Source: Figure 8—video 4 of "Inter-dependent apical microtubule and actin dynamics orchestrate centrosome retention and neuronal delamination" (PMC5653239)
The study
The authors use live and super-resolution imaging of chick and mouse neuroepithelium to examine how microtubules, actin and the centrosome behave when newborn neurons detach from the ventricular (apical) surface, and test this with drugs and genetic tools.

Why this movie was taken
It is one of the drug conditions in the centrosome experiments; related movies show ML-7 and DMSO vehicle. It is a transverse slice of chick embryo spinal cord, electroporated at stage HH10-12 and cultured in medium containing taxol (10 µM, stabilises microtubules), added at the start of imaging. Neurog2 (pCIG-Neurog2) is mis-expressed to promote neuronal differentiation and its reporter labels nuclei green; GFP-GPI labels cell membranes, also green; PACT-TagRFP labels centrosomes red. Single panel, maximum intensity projections of deconvolved wide-field stacks, one every 10 min; the printed clock runs from 0 to 350 min. The file may repeat frames. No scale bar or orientation label is visible in the two frames seen.

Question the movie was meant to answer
With taxol present, what do the centrosome and the cell process reaching the apical surface do over about 6 h?

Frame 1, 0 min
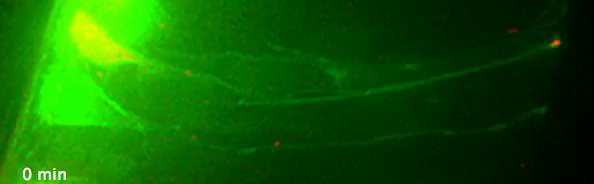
Newborn neurons in this slice still span the neuroepithelium, with cell bodies near the basal edge and thin apical processes running toward the ventricle. In earlier work on chick spinal cord, Neurog2 drives such cells to differentiate and lower N-cadherin. Adherens junctions hold the apical endfoot, where the centrosome sits at the base of the primary cilium. Actomyosin then constricts the junctional ring, and the tip is shed with the cilium (apical abscission; PMC7892903), while the centrosome stays with the neuron and the process retracts. Microtubules run along the process and contact the centrosome, so taxol, by stabilising them, tests whether their dynamics are needed for constriction, centrosome movement or withdrawal.

Taxol has only just been added, so this is essentially the starting state. One neuron appears fully attached: its GFP-GPI-labelled process reaches the ventricular surface, and a compact PACT-TagRFP spot marks a centrosome at its tip. The strong TagRFP in one basal cell body is probably excess PACT reporter, and that cell likely owns this process, although the link is faint midway. A second process also reaches the ventricular edge, ending in a slight swelling without a clear centrosome; a PACT spot beside its middle could be its own or a neighbour's. Neither process shows an obvious abscission constriction.

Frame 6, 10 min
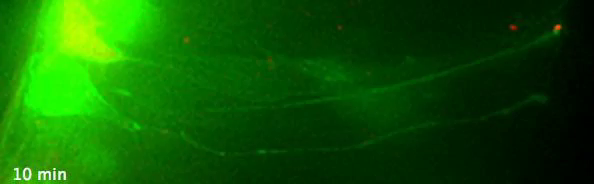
Both apical processes hold their attachments over the first 10 min, so neither neuron has begun to withdraw. The PACT-TagRFP-labelled centrosome stays at the tip of the first process, at the ventricular surface, and its GFP-GPI-labelled membrane runs smoothly up to it with no local thinning that would suggest actomyosin constriction. The cell bodies and process tips shift together to differing degrees, which fits slice movement and image realignment better than active migration.

The second process is now easier to follow back toward the lower basal cell body, so that neuron probably owns it. Its slightly swollen tip stays at the ventricular edge, with no centrosome resolved there. The PACT spot that lay beside its middle is no longer visible there; it may have left the focal range or belonged to a neighbour.

Taxol may still be penetrating the slice, so this stability cannot yet be attributed to the drug.

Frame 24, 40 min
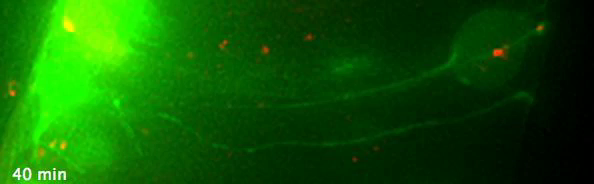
Both neurons keep their apical attachments through 40 min. The first retains its PACT-TagRFP centrosome at the tip, and both tips shift with the ventricular edge, so this is slice movement and not withdrawal. The second tip stays swollen at that edge, though no centrosome is resolved there.

At 30 min a large cell appears beside the ventricle, teardrop-shaped with its narrow end pointing basally, and it is rounder by 40 min. It carries a bright, slightly fragmented PACT focus. It is probably a progenitor whose nucleus has moved apically to divide, since neuroepithelial cells round up there for mitosis; its change of shape favours this over simple movement into focus, which may still contribute. The first neuron's process can be traced across it to the tip, suggesting overlap in projection. Taxol could disturb its spindle poles, but that is untested here.

Basally, the lower cell body extends a tapered protrusion along the basal edge, visible from 20 min and clearer by 40, perhaps an early axon, while its apical process remains in place.

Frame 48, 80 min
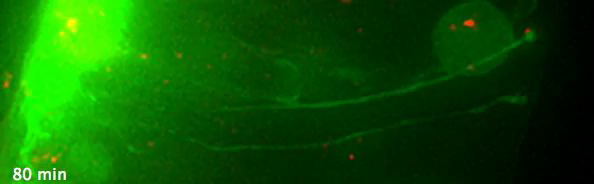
Both neurons remain attached through 80 min, with no sign of abscission or withdrawal. The first neuron's apical process now runs smoothly and continuously to a small membrane swelling at the ventricular surface, and its PACT-labelled centrosome stays at or just beside that tip. The second process also keeps a broadened end at the surface, again with no centrosome resolved. Taxol has not made either process collapse, but 80 min is too short to call this a block.

The rounded cell has neither divided nor left the apical region for about 50 min. It has shifted so that the first process now skirts its margin, which strengthens the reading of two overlapping cells. Its main PACT focus is accompanied by smaller ones, consistent with disorganised spindle poles and possibly taxol-induced mitotic delay, although without labelled chromosomes this is a guess.

Basally, the protrusion persists, lengthens slightly and gains a short side projection by 80 min, so the neuron's basal membrane remains active while its apical attachment holds.

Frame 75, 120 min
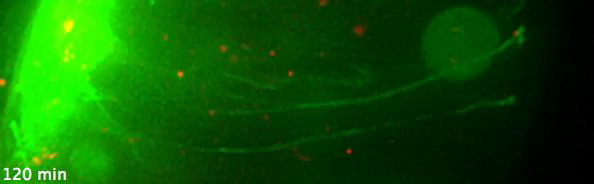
Both neurons stay attached at 120 min. Their apical tips moved slightly basally, but the ventricular edge and the rounded cell shifted with them, so this is mainly slice movement, not withdrawal. The first neuron's GFP-GPI-labelled endfoot has become irregular, with short projections, and its PACT-labelled centrosome now seems to lie within the tip or just basal to it. That is too small a shift to call centrosome retreat. The second process looks fainter and patchy along its apical half while its swollen tip persists, with no localised constriction.

The rounded cell is still undivided after about 90 min, longer than mitosis usually takes, which keeps taxol-induced arrest plausible. Its bright PACT focus dims abruptly by 90 min, leaving weak foci on opposite sides, either spindle poles or spots moving through focus.

Basally, the side projection is gone by 90 min. Short membrane spikes come and go on the ventricular side of the bright cell mass, and a new projection appears basally at 120 min. Protrusive activity, probably actin-driven, therefore continues under taxol, though whether at its normal level cannot be told from this slice. Such turnover makes my "early axon" reading less secure.

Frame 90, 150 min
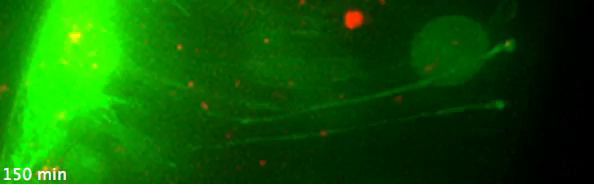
Both neurons are still attached at 150 min, with no abscission or withdrawal. Their tips move slightly basally again and the rounded cell shifts by a similar amount, while the basal edge and the bright cell mass shift slightly toward the ventricle. The slice is therefore shortening along its apicobasal axis, by about 4% since 120 min, and both processes shorten with it. The first endfoot loses its irregular projections and becomes compact by 150 min, with its PACT-labelled centrosome still inside the tip. The slight basal offset I noted at 120 min therefore did not develop into centrosome retreat. The second process has a thicker segment behind its tip at 130–140 min, but is thin and more even by 150 min. That is transient membrane remodelling or a focus effect, not progressive constriction.

The rounded cell remains undivided about 120 min after it appeared, with weak PACT foci in two places, strengthening the case for taxol-induced mitotic arrest. Basally, fans of fine membrane spikes keep remodelling, so the cortex remains active.

A large PACT-TagRFP body brightens in mid-epithelium; it is too big for a normal centrosome and probably an aggregate, or a strongly expressing cell coming into focus.

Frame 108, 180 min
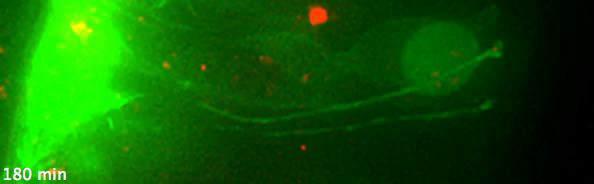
Both neurons remain attached at 180 min, with neither abscission nor withdrawal. Their tips moved basally by similar amounts, and the rounded cell moved nearly as far, so this is again mainly tissue movement. The first neuron's PACT-labelled centrosome stays within or just behind its tip. The endfoot is less compact by 180 min, and the process bows more in its basal half, probably from tissue deformation. The second process becomes uneven and beaded but keeps its swollen end, with no single narrowing site that progresses.

The rounded cell is still undivided after about 150 min. Several separate PACT foci now overlie it, which fits taxol-induced multipolar or fragmented spindle poles, although some may belong to overlapping cells.

The large PACT body moves steadily basally, farther than the surrounding tissue, so it is probably carried inside a moving cell. Basally, the spike fans give way to one tapered protrusion by 180 min, showing continued membrane remodelling.

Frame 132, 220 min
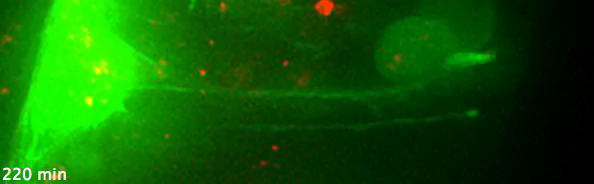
Both neurons still reach the ventricular region at 220 min, but the first has remodelled its apical end. Its process thickens toward the tip from 190 min, and by 220 min GFP-GPI membrane is concentrated in an elongated, club-shaped endfoot with a PACT spot still at its extreme apical end. The process just basal to this club is faint. That could be early narrowing before abscission, but membrane accumulation, folding or focus could look the same, and there is no clear break. The basal half of the process straightens and now runs into the bright cell mass, supporting its ownership.

The second tip edges basally while the first barely moves, so slight withdrawal is possible, though local tissue deformation could explain it.

The rounded cell stays undivided but shifts basally as a second large rounded cell becomes visible beside the ventricle; more than one such cell fits mitotic accumulation under taxol. Basal spikes fan, curl and disappear by 220 min. The large PACT body has stopped moving basally, weakening my cell-transport reading.

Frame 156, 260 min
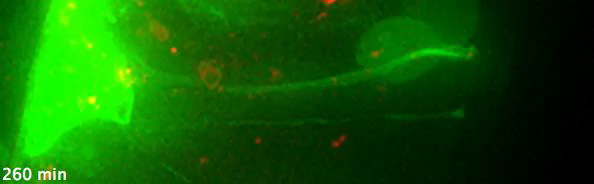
Both neurons remain attached at 260 min, and the first neuron's apical process has thickened without being severed. The faint stretch I flagged at 220 min as possible early narrowing is bridged by continuous GFP-GPI membrane from 230 min, so it was probably a focus effect or transient membrane redistribution, not the start of abscission. The endfoot hooks at 230 min, rounds up at 240 and is slightly splayed by 260, while a PACT-labelled centrosome stays at its extreme apical end. The membrane is therefore remodelling without centrosome retreat.

The second process stays thin, and its end flares at the surface by 260 min. Its tip moves basally less than the first tip and the rounded cell do, which weakens my earlier suggestion that it was withdrawing.

The rounded cell is still undivided about 230 min after it appeared and keeps several PACT foci, supporting mitotic arrest with abnormal poles. Basally, the cell mass becomes concave along one side and pulls out a corner protrusion, so cortical remodelling continues under taxol.

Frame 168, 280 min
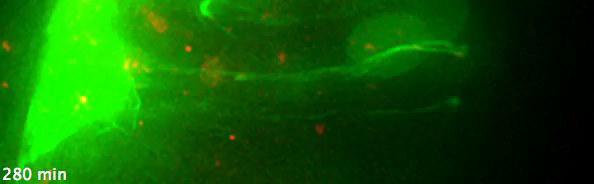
Both neurons still reach the ventricular region at 280 min, and the first neuron's endfoot opens out without being severed. Its GFP-GPI membrane separates into two strands from 270 min that rejoin near the tip. These are probably the two edges of a widened or flattened process, although a neighbouring process lying alongside would look similar. A PACT-labelled spot remains at the extreme tip, which moves basally with the rounded cell, so the centrosome has not clearly retreated. That spot has dimmed to about half its strength at 260 min, however, and a second PACT spot lies on the process where the strands part, clearest at 270 min; a spot at 280 min lies nearer the tip. These spots could belong to the overlapping rounded cell, but PACT material moving within this neuron cannot be excluded. A small membrane swelling appears midway along the process by 280 min.

The second tip changes from a flare to a rounded bulb on a faint, thin stalk. That could precede abscission, but there is no break, and earlier swellings reversed.

The rounded cell stays undivided after about 250 min. Basally, the corner protrusion breaks up into fine spikes, so the cortex keeps remodelling under taxol.

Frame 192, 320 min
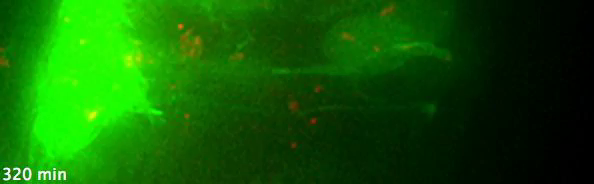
Both neurons still reach the ventricular region at 320 min, with no clear abscission or withdrawal. Their tips move basally and the rounded cell by a similar amount, while the cell mass moves slightly toward the ventricle, so continued apicobasal shortening of the slice explains most of it. A faint PACT-labelled spot stays at the first neuron's tip. A second PACT spot lies on the process about a tenth of its length behind the tip and keeps that distance from 280 to 320 min. It does not travel toward the cell body, so there is still no progressive centrosome retreat, but it could be the overlapping rounded cell's or this neuron's own.

From 310 min its GFP-GPI process appears as a straight mid-segment and an apical strand over the rounded cell, with only dim membrane between them. As GFP-GPI is dimmer across the apical region, focus or bleaching is likelier than severing. The second tip flares again, so the bulb I flagged as possibly pre-abscission was transient. PACT spots near its shaft cannot be assigned to it.

The rounded cell remains undivided after about 290 min, with separated PACT foci. A large mid-epithelial PACT body resolves into granules, favouring a cluster of aggregates.

Basally, the fine spikes give way to a rimmed, lamella-like sheet at 290 min, a smooth edge at 300 and a narrow projection by 320, so protrusive remodelling persists.

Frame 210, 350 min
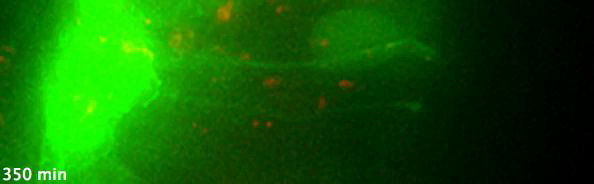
Both neurons still reach the ventricular region at 350 min, so neither completes abscission or withdrawal during the movie. By 350 min the first neuron's GFP-GPI process can again be followed, faintly, from the cell mass to its tip, which argues against severing at 320 min. Its endfoot narrows, and a PACT-labelled spot remains at its end, though with only about an eighth of its starting contrast. The second PACT spot on the process keeps its fixed distance behind the tip, so nothing travels toward the cell body; whether it is this neuron's remains unresolved. The second tip stays flared until 340 min, then becomes a small bulb, with no centrosome resolved. Both tips shift basally, roughly with the rounded cell, while the cell mass moves toward the ventricle.

The rounded cell remains undivided about 320 min after it appeared, consistent with taxol-induced mitotic arrest. Basally, a fan of spikes at 330 min is lost and a curled, ruffle-like edge forms by 350, so cortical remodelling persists.

The result fits a need for microtubule dynamics in abscission, probably through their interplay with apical actin. In the matching DMSO movie, one neuron separates from its tip between about 130 and 170 min and its PACT spot then leads the retracting process basally, which neither neuron does here. Two taxol neurons against one control still cannot exclude slow or unready cells.

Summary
Newborn neurons leave the ventricular surface by constricting and shedding the apical tip (PMC7892903), keeping their centrosome and withdrawing the process (known from earlier work). Here, with taxol, two neurons kept their apical processes throughout the 350 min. The first kept a PACT-labelled spot at or just behind its tip, though it faded to about an eighth of its starting contrast. Its GFP-GPI-labelled endfoot remodelled reversibly: club-shaped at 220 min, thick and continuous at 260, dim over the rounded cell at 310–320, faintly traceable again by 350. The second alternated between flared and bulbous tips without breaking.

Both tips ended well basal to their starting positions. The distance from cell mass to tips barely changed for 120 min, then fell, ending more than a quarter shorter; from basal edge to tips the loss was about a quarter. A rounded cell beside the ventricle moved at least as far, and the apical margin of neighbouring tissue stayed level with the first tip, so shrinkage or deformation of the slice is likelier than withdrawal. That rounded cell, visible from 30 min, never divided, consistent with mitotic arrest. The basal cells kept extending and losing spikes, sheets and tapered protrusions, so their cortex stayed active.

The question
Largely answered for the process, partly for the centrosome. In the first neuron, a PACT spot stays at the apical end of an attached process for about 6 h, with no progressive retreat, abscission or collapse; 0, 80, 180 and 260 min show this best. In the matching DMSO movie, one neuron separates from its tip between about 130 and 170 min, leaves a membrane particle behind, and retracts with its PACT spot leading. A taxol-treated neuron in another of the paper's movies also keeps its flared tip, for 380 min. The contrast fits a need for microtubule dynamics in abscission, but these are single cells, so slow or unready neurons remain possible.

Three limits remain. From 280 min a second PACT spot lies on the first process, about a tenth of its length behind the tip, and keeps that distance; it may be the overlapping rounded cell's, but partial relocation of this neuron's PACT cannot be excluded. The second process has no resolved centrosome, so it says nothing about centrosome movement. The ventricular edge is indistinct late on, so final attachment is inferred, and slow shortening cannot be fully separated from tissue deformation.

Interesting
1. A teardrop-shaped apical cell rounds up from 30 min and then stays undivided for about 320 min, with several separated PACT foci at 180 min. Its diffuse green fill could be nuclear reporter released at mitotic entry. Micromolar microtubule drugs arrest other cells in mitosis (PMC10602348), so taxol-induced arrest with abnormal poles is likely, but a swollen, dying cell is possible. Phospho-histone H3, tubulin, centrin and cleaved-caspase staining would distinguish these.

2. The first endfoot thickens, hooks and splays between 220 and 280 min while its PACT spot stays at the tip. Membrane might accumulate because constriction starts but fails, or because stabilised microtubules alter delivery. Confidence is low, as an overlapping process could mimic this. Imaging F-actin, myosin and EB3, with centrin to assign the second PACT spot, in singly labelled neurons would test it.

3. Large PACT bodies appear in mid-epithelium, including a ring-like one at 260 min. They could be overexpression aggregates, debris in lysosomes, or ectopic microtubule-organising material. Aggregates or debris seem likelier; γ-tubulin, centrin and LAMP1 staining, with and without taxol, would tell.

